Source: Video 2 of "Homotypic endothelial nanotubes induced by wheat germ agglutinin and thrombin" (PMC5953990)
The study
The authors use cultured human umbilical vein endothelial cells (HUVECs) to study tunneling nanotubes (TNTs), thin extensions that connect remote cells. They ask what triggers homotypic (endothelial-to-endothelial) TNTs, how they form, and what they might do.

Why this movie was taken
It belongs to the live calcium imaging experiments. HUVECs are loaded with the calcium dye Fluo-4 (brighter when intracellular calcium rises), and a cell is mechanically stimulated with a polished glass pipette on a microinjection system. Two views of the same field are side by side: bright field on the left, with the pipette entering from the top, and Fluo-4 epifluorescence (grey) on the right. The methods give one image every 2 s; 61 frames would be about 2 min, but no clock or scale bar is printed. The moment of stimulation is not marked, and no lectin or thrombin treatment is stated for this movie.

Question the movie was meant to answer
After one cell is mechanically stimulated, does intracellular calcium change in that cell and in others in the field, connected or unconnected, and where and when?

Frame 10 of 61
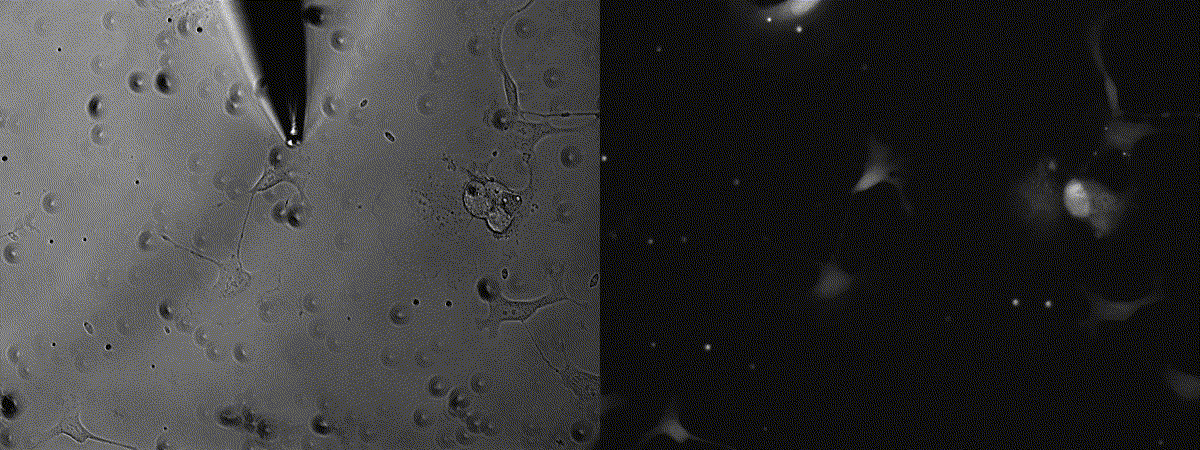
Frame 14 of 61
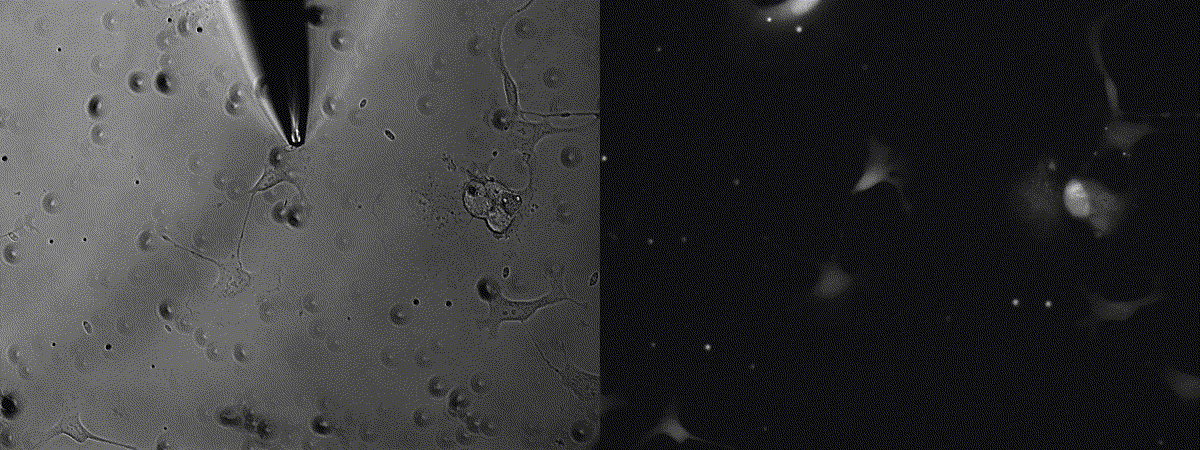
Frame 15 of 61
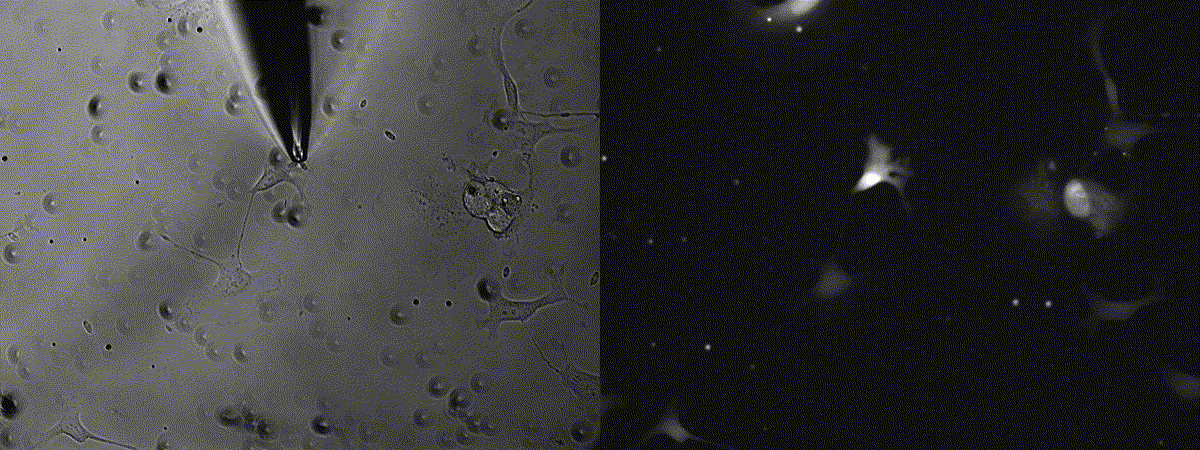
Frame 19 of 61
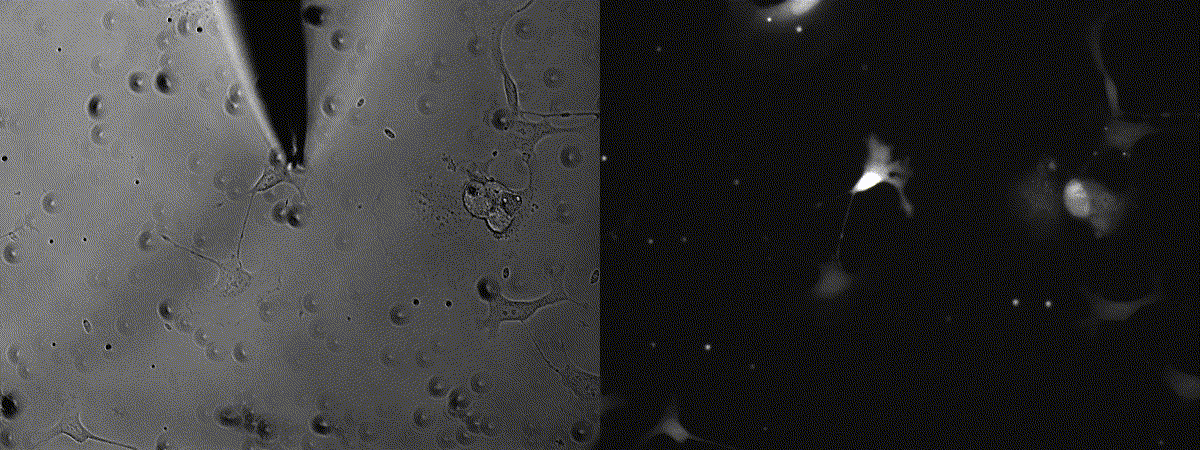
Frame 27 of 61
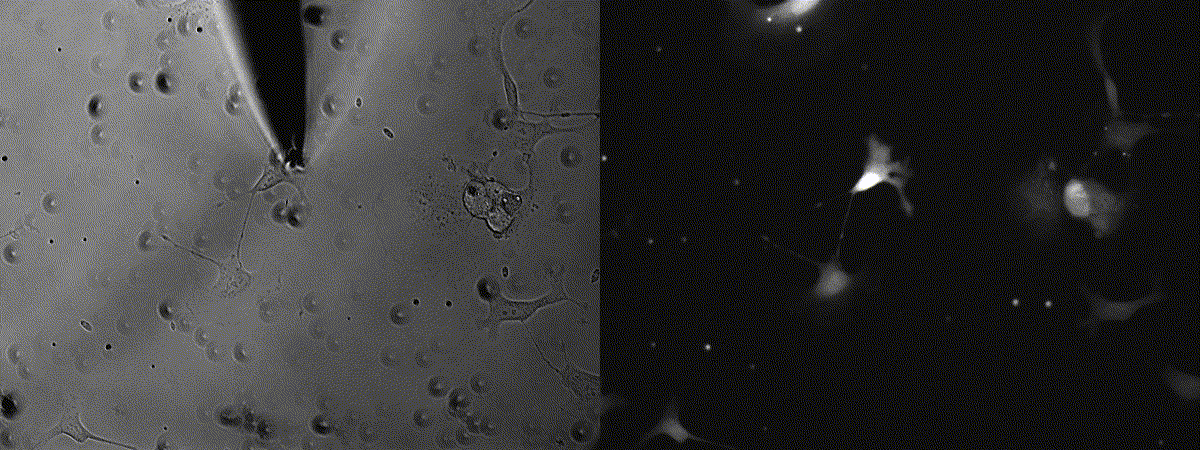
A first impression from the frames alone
The signal crosses the process quickly, then waits about 10-12 s before the partner responds. Seen: Fluo-4 brightens along the process to the partner's edge by about 32-34 s (half its length at frame 16, whole length by frame 18). The partner's body rises by only a few percent until about 44 s. Known: calcium is strongly buffered, and IP3 receptors need enough IP3 and calcium before they fire. Inference: the slow step is probably not travel along the process but passage through its end (for example gap junctions, or a narrow or closed tip) or build-up to threshold in the partner. A freely open-ended tube carrying enough calcium would be expected to start a local rise at its mouth sooner. The delay therefore bears on whether this is an open nanotube.

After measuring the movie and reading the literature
Calcium reaches bridge end before neighbour responds
After one blood-vessel cell is poked, calcium fills its thin bridge within about 4 seconds and the neighbour responds about 10-12 seconds later; a quiet wait like this is seen at only 1 of 4 bridges in the paper's three movies, and it cannot show whether a bridge is open or closed.

The decisive tests (connexin block, dye injection, cutting the process, faster imaging) are absent, so the mechanism is untested. What can be checked is timing, at four links in three movies.

In Video 2 the poked cell brightens at frame 15 and its thin process fills to the end by frames 17-18. The lit process runs slightly inside the partner's outline and stays flat there until frame 22. The partner takes off at frame 23 and reaches half-maximum at frame 29. At 2 s per image the wait is 10-12 s to onset and about 24 s to half. The observation is confirmed in this one pair. The partner creeps up by 4-11% beforehand; one unlinked cell creeps as fast and three do not, so a small early partner response remains possible. A brightness step at frame 23 enlarges the first jump but does not create it.

The other links set limits. In Video 3, right, the process tip is half-maximal at frame 17 and the next cell only at frame 37, but that cell ramps up from frame 20 rather than staying silent. In Video 3, left, there is no stall. In Video 1 the near branch lights by frame 16 and the far process at frames 30-35; the partner ramps from about frames 27-29 and is half-maximal at frame 48. So 3 of 4 partners are late to half-maximum, but only 1 of 4 shows a quiet wait at the end of the process. Video 3 is described as involving cell damage.

Slow delivery followed by threshold release in the partner fits best (inference). The step to a closed or gap-junction end does not follow. An open tube with assumed dimensions also needs seconds to tens of seconds to load a cell with IP3, and Fluo-4 does not report IP3. The process end also brightens slightly when the partner fires, while most off-process spots do not; that speaks against a tight barrier, or is residual blur. A diffusible messenger is not excluded: two cells at the bottom-left edge rise slowly, although nearer right-hand cells do not.

The paper shows slow transfer as stills in Fig 7 for Video 1, gives no delay, and leaves Cx43 and IP3 open. Supplementary figures could not be displayed. The nearest paper opened, PMC3469499, already shows that passage through a nanotube depends on coupling, and a review cites gap-junction-dependent IP3 transfer through nanotubes. What remains is a link-by-link timing in endothelial cells: a new case of a known kind.

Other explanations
1. Open, narrow tube with diffusion-limited supply (about 0.35). With assumed values (30 um long, 3000 um3 cell, 10 uM source), an open tube of radius 0.25-0.5 um takes 4-25 s to bring the cell to 0.05-0.1 uM by fast IP3 diffusion, and longer for slow IP3 or buffered calcium. For: ramps in 2 of 4 links; slight rise of process end with partner. The sketch does not model the local rise at the mouth, so it answers the reader's argument only in part.
2. Diffusible messenger, for example ATP (about 0.15). For: no link was cut; two cells without visible links at the bottom-left edge rise slowly, to 31% (cell) and 69% (edge mask) at f61 after correction. Against: four of the unlinked cells on the right stay within about 14% of baseline (one of these is the reference itself, +19% uncorrected at f61), although they are nearer.
3. Flicker or file artefact (under 0.05): step about 4-6%, partner rise about 2.5-fold.
4. Continuous partner rise from about f17 in Video 2, with no wait (about 0.15): creep exists, see observation.
5. Process owned by the partner (under 0.1): it brightens from the target end at f16, 7 frames before the partner.

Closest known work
Nearest opened: PMC3469499. Mechanically stimulated astrocytes and nanotube-linked neurons; Cx43 at the contact; no neuron calcium when uncoupled (n = 4). Same: passage depends on more than the tube being there. Differs: neurons, voltage-gated entry, no end-of-tube wait in the passages read.
PMC5651011 (review, opened): cites Lock et al. 2016 for IP3 transmission through TNTs by a gap-junction-dependent mechanism, and Smith et al. 2011. The originals were searched for, not found and not read; they may already contain the wait.
PMC3531288 (opened by keyword): mechanically stimulated human endothelial chains in contact, about 1.8 s per cell, variable by a factor of two; gap-junction diffusion model. Differs: no thin processes, shorter delay.
PMC5709493 (opened by keyword): TNTs with gap junctions at ends in HIV infection; no calcium delay.
PMC9181466 (review, opened by keyword): pore-like and gap-junction-sensitive TNTs.
Left as new: timing at four endothelial links, and its variation from link to link.

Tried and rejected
- A quiet wait at every link: rejected, 1 of 4.
- Process isolated from the partner: withdrawn after the off-process halo control.
- Delay excludes an open tube: rejected.
- Partner's early creep as a specific signal: undecided; one unlinked cell creeps as fast, three do not.
- Flicker as the cause of the f23 take-off: rejected.
- Failed steps: a check stopped on a print error, repeated; the correction in a check used a wrong mask, so its values are in effect uncorrected; the repeat in a check kept only one reference cell (x1115), which itself drifts by a few percent. One Video 3 control box ('far r') gave meaningless values on near-empty background and was not used.

